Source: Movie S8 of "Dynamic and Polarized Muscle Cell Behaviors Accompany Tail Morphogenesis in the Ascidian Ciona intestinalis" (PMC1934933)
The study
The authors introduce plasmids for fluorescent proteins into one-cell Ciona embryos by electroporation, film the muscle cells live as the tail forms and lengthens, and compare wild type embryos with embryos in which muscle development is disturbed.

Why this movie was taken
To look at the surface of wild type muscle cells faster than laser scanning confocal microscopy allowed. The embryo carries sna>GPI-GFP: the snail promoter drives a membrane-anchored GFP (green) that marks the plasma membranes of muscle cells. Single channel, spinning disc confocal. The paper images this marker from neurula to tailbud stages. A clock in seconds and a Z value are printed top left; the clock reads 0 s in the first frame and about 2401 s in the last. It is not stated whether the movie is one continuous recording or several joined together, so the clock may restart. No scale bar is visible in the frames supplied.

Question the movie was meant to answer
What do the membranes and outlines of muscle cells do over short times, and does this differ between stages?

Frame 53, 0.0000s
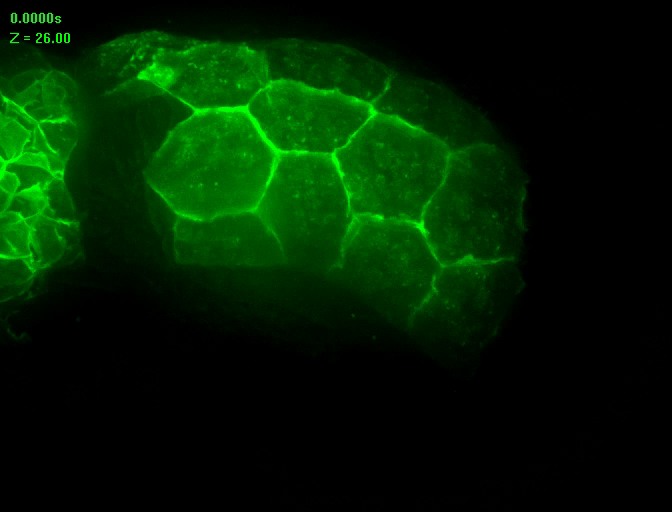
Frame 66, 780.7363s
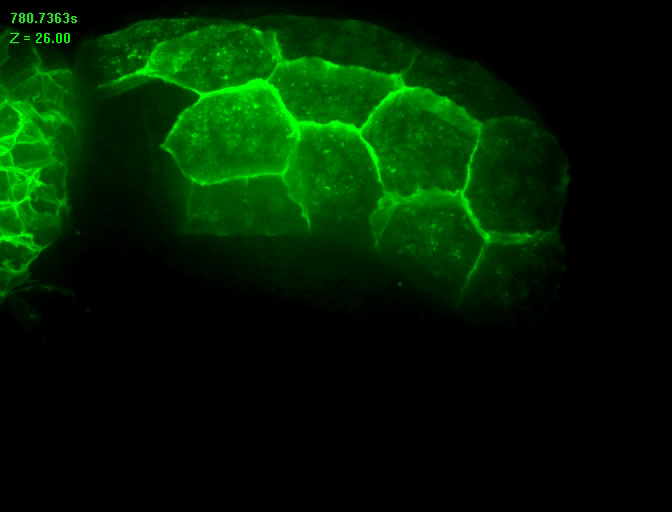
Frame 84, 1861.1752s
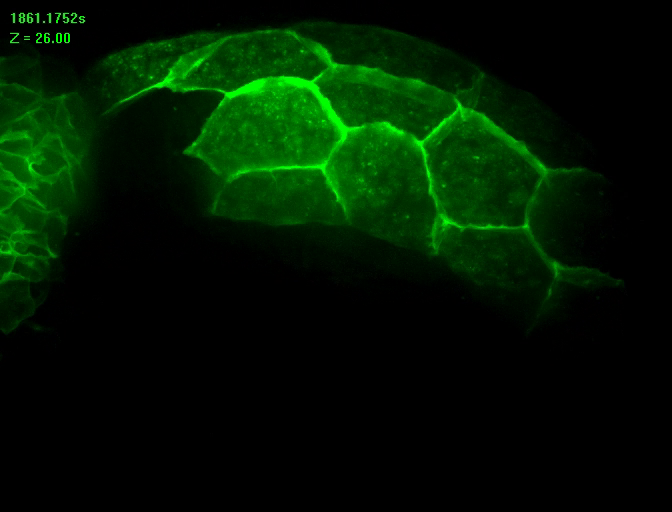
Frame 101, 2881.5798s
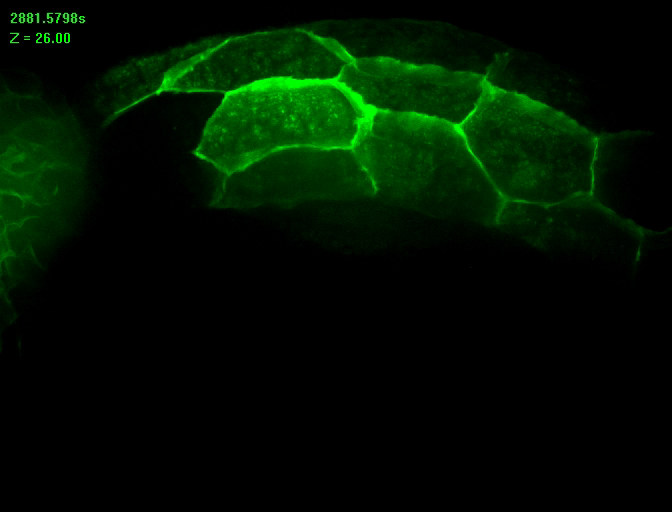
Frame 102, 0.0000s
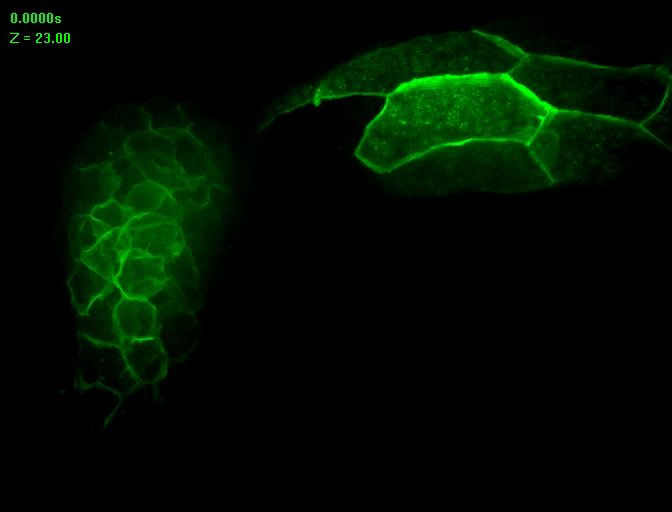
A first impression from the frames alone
One oblique contact shrinks while the adjoining contact along the tail axis grows: a possible slow neighbour exchange in progress. Seen: the brightest cell's contacts do not stretch in proportion. By eye on the contact sheets, its upper trunk-side border, which lies along the tail, roughly doubles from frame 53 to frame 101, while the cell as a whole gains only about a third in length. The oblique upper contact at the tail-side end stays similar, then shortens in the second recording's last part. It shortens again in the third recording, to a small remnant beside the web by frames 138-142. Established: in other epithelia, shrinkage of selected contacts toward a vertex precedes neighbour exchange. Inference: the notes describe elongation at fixed topology, but contact length is being redistributed in an oriented way, so the tissue may be moving slowly toward an exchange, or cells may be sliding along shared edges. Tilt and the web covering the corner could fake part of this, and the start of the third recording makes the contact look longer again.

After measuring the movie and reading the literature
Muscle cells stretch; no neighbour swap seen here
In one sea squirt muscle cell followed as the tail lengthens, borders along the tail grow while one slanted border keeps nearly its length and another border slowly halves, but no border closes and no neighbour swap is seen at that corner in 90 of 90 frames.

As the Ciona tail lengthens, its muscle cells change from near-regular hexagons to long bricks. The first reader saw that one bright cell's borders stretch unequally and suggested a slow neighbour exchange.

First, what cannot be tested here: true three-dimensional border lengths, myosin, and what happens after the last frame. All lengths below are in projection, from one corner of one cell unless stated.

The unequal stretch is real. From frame 53 to 101 the upper border along the tail grew from 52 to 115 px while the cell lengthened 1.33-fold (tracker 48 to 108). But the oblique border said to shrink to a remnant does not. It was measured in 41 of 41 frames of the third recording and never fell below 48 px; its first and last ten frames have medians of 54 and 52 px. Close-ups show a sharp line from corner to corner with a dim slab inside it (8 of 8 frames). I infer that the slab is a slanted side wall and that its inner edge was mistaken for the contact.

Some measurements go the other way. That border falls from 64 to 49 px over the last 24 frames. In a control with artificially shortened borders, the tracker recognised a shrunken oblique border in only 6-7 of 11 frames, so the direct view carries weight too. A different border, at the tail-side end, does shrink: 62 to 41 px in the second recording and 41 to 31 px in the third. It slows but has not stopped; the control reads that border well (11 of 11). I withdraw my earlier word 'plateau'.

Still, no exchange is seen. The two old contacts are present in 90 of 90 frames and the two contacts an exchange would create appear in 0 of 90. Among nine contacts in the second recording, 4 of 4 along the tail grew. Of five others, one clearly shortened, three are within error of no change and one grew 1.38-fold. In Movie S6, one embryo, 2 of 2 axis borders doubled; two of three end borders shortened and one returned to its starting length.

A uniform stretch does not fit: the residual is 13.8 px against 4.5 px expected. Local sliding of corners, roll, or the cell's free edge could explain this.

The paper already states elongation with unchanged neighbours, and Figure 8 seems to show this same cell, with lengthening sides and short ends. Figure 7 shows neurula protrusions only. Fly work shows true exchanges through a fourfold vertex, which is not seen here. The finding is mostly ordinary; what is left is a list of border lengths for one cell.

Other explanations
1) Slow exchange at B/U2, about 0.04. For: 64 to 49 px over frames 118-142, below the affine prediction in recording 2, and the length control detects a shrunken B/U2 in only 6-7 of 11 frames. Against: never below 48 px in recording 3; direct view shows it from vertex to vertex.
2) Slow exchange at B/R, about 0.1. For: 62 to 31 px, below affine prediction. Against: slowing (about 20 px in 48 min, then about 10 px in 40 min); U2-L contact 0 of 90; short end contacts in S6 persist at 7-11 px.
3) The 'remnant' is a projection effect, about 0.85 as cause of that reading. Seen: sharp outer edge with a dim slab on B's side in 8 of 8 recording 3 frames profiled. Inferred: the slab is a slanted side wall in a z-projection; that frames are projections was not stated in the passages read.
4) Tilt or roll explains all the uneven growth, about 0.15. For: curved, swinging tail. Against: same direction for both axis contacts in S6.
5) Vertices slide locally along borders without exchange, about 0.15. For: the affine misfits. Against: free trunk-side edge and roll could give the same.

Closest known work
PMC1934933 (source, passages and figures opened) is nearest: same cells, reports elongation at fixed neighbours. Left as new: only per-contact lengths for one cell and its neighbours, including B/R halving; no new mechanism.
PMC8688927 (passages opened): Ciona tail muscle, cites the source; three rows; no contact dynamics in those passages.
PMC11658770 (passages opened): fly germ band, interfaces collapse to a fourfold vertex and resolve; no such collapse here.
PMC2543113 (passages opened): zebrafish muscle; its abstract describes intercalation/elongation, a different setting.
PMC7729023 (abstract opening only, not opened): fly trachea, shape change versus intercalation.

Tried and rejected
Uniform affine stretch of cell B and of nine tissue vertices: rejected as a full account. A fit on five vertices was too rough to rely on. U2/R contact lost by the tracker from about frame 73 in recording 2. First recording 3 tracker failed its own control on B/R (read 68-100 px for 9-39) and was replaced. A plateau for B/R was claimed in the first version and is withdrawn.

